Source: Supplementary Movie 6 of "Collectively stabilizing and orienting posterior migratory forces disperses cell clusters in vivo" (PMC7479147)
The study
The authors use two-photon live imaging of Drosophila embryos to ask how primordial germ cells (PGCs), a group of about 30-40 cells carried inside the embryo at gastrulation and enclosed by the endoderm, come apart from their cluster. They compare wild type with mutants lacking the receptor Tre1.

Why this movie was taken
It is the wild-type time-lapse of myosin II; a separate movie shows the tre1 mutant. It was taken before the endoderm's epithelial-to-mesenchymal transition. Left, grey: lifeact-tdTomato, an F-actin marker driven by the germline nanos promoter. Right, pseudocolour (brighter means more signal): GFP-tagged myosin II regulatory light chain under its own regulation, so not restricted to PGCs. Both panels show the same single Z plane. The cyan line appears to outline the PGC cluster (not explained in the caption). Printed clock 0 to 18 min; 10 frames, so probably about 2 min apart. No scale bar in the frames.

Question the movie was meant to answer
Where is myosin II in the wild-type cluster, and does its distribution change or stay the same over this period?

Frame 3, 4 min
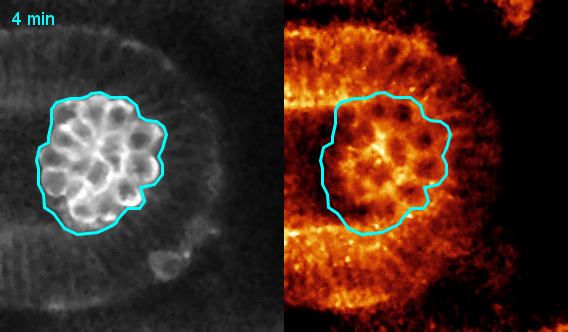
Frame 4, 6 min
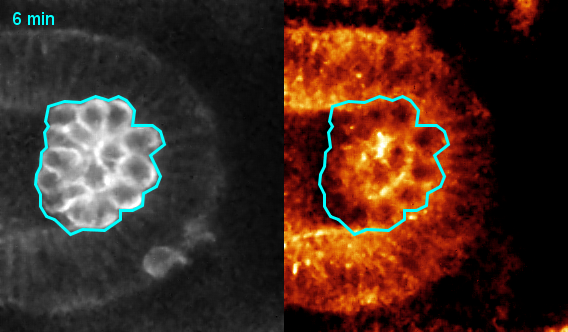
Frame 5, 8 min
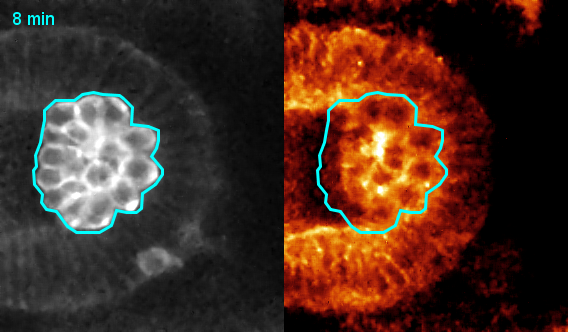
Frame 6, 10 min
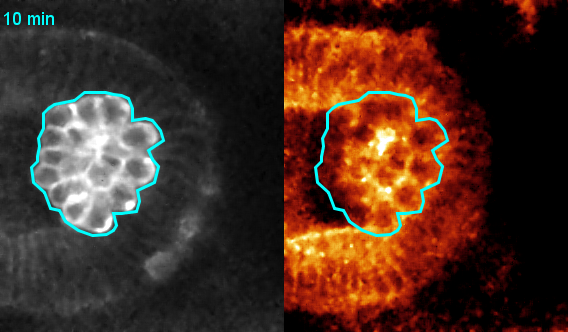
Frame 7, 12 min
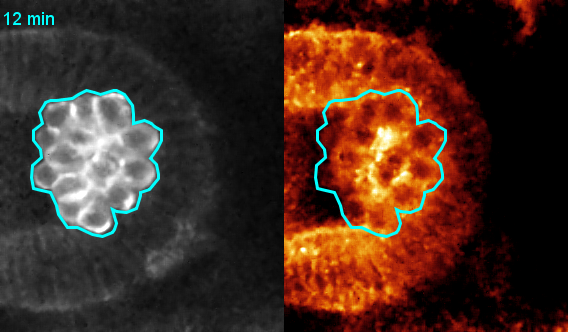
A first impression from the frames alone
Outer contacts open on the endoderm side while inner sides stay joined and the lumen side stays comparatively smooth. Frames: endoderm-facing PGCs become rounded and separated by notches, deepest between two cells from 10 to 18 min. Lumen-facing notches stay shallow, and a bulge there at 14 min flattens by 16. No cell leaves. Inference: loss of adhesion or rounding may begin at the outer parts of contacts and be biased toward the endoderm, through contact, a local cue or the confining wall. This is the opposite end from the myosin-rich rear, so early loosening may not be direct tearing by rear myosin. Focus and variation in cell packing are alternatives.

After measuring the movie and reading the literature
Germ-cell cluster grows lobed, mainly beside the endoderm
In one plane of one wild-type fly embryo, the edge of the germ-cell cluster facing the endoderm becomes scalloped over 18 minutes while the lumen-facing edge changes less, but none of three other wild-type-background clusters repeated that one-sidedness, so it looks like ordinary early loosening.

The tests that would settle the cause (3D contact area, local E-cadherin, following notched cells to exit) cannot be run here. The test that could be run, repetition of the side bias, came out against the idea: 0 of 3 other wild-type-background clusters.

What is seen, in one embryo and one plane: at 0 min the rosette is nearly smooth. By 10 to 18 min the cells next to the endoderm form separate lobes. Three of four endoderm-side notches deepen, the clearest from about 5 to 17 pixels. Concavity on the endoderm half grows from about 400 to 600-900 pixels; the lumen half starts near 300, jumps at 12-14 min and ends near 400, so it grows too. The endoderm half is larger from the first frame. The lobes are in the lifeact signal. A stricter lifeact threshold reverses the side difference in 6 of 10 frames, apparently because it cuts into dim lumen-side cells.

'Open' is doubtful. Endoderm-side notches hold myosin signal, whereas lumen notches are almost black and dark pockets in the tre1 movie are detected. Endoderm may fill them, but they are brighter than the outer endoderm, so blur from germ cells may contribute.

The bias does not repeat. In Movie 1 wild type, the lumen side is more concave in 7 of 8 frames and has the deepest cleft, although its endoderm side also becomes more lobed (projection). By eye, the Movie 18 control opens clefts between lumen-facing cells and Movie 8 has a bay facing the lumen. Two of two tre1 clusters, which fail to disperse, are also notched, on opposite sides. Notching alone therefore does not predict exit.

The proposed conflict with rear myosin is not needed. The paper describes rear contraction with reduced contact, fronts pressed on the endoderm and rears as the last tether. Fig. 1a shows lobed clusters with joined rears, Fig. 8 draws them, and Fig. 3e prints this movie's scalloped outline. E-cadherin ratio stays constant and extra E-cadherin does not delay dispersal, though local change was not measured.

I conclude that this is most likely ordinary early loosening, already visible in the paper. The one-sidedness is unreported in what I read, rests on one embryo, and may reflect packing, wall or plane; that cause is inferred.

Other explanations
1. Endoderm-biased loss of adhesion or rounding cue (first reader), about 5%. For: bias in this movie. Against: 0 of 3 repeats. In Movie 1 WT the lumen concavity is larger in 7 of 8 frames (421, then 985-1346 px from frame 3) though its sector was smaller; the exception is frame 2 (653 endoderm, 549 lumen); its endoderm side also grows, 366 to 470-828 px; its deepest cleft, 25-28 px from frame 3 on, is on the lumen side. Movie 18 control shows clefts between lumen-facing cells by 10-16 min; Movie 8 has a deep lumen-side bay. The paper finds a constant whole-cell E-cadherin ratio, and extra E-cadherin does not delay dispersal; neither excludes a local change.
2. Single-plane sampling, about 35% as a contributor to the side difference. For: one Z plane, late blur. Against: no one-sided sharpness trend; smooth rise of the -65 deg notch.
3. Wall mechanics (fronts pressed into endoderm, which fills between lobes), about 30% as a contributor. For: notch myosin signal. Against: per-frame notch medians (85-98) exceed the outer endoderm band (61-76) and approach the cluster rim (99-112), so blur from germ cells may supply part of it.
4. Outline drawing, under 5%: lobes are visible in lifeact.
Rivals 2 and 3 overlap with the best explanation.

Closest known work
PMC7479147 (opened; source; nearest): same cells and movie; reports contact reduction, rear contraction, rears as last tether, and prints the scalloped outline. Left as new: only the one-embryo comparison of cluster sides, which did not repeat. PMC13273321 (opened, passages): Tre1 gives a radial configuration of polarised cells that detach before transmigration; studies germ cell-endoderm adhesion; no rim-notch measurement in the passages read. PMC2911388 (title and opening only): Tre1 needed for germ cell migration. Kunwar et al. 2008, a lead from memory for earlier work on Tre1 and E-cadherin, was not found or opened.

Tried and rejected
Drift, one-sided defocus, duplicated frames and outline drawing as sole causes. High lifeact threshold: contradicts the side difference in 6 of 10 frames, set aside because it cuts into dim lumen-side cells. Fluid-filled gap at the endoderm-side notches: not supported by the myosin channel, but blur is not excluded. tre1 as a clean control: rejected, because sides disagree between movies (lumen half larger in 10 of 10 frames of Movie 7; right sector larger in 8 of 8 frames of Movie 1 tre1 with unequal sectors and a different cluster shape). Movie 12 begins at EMT.

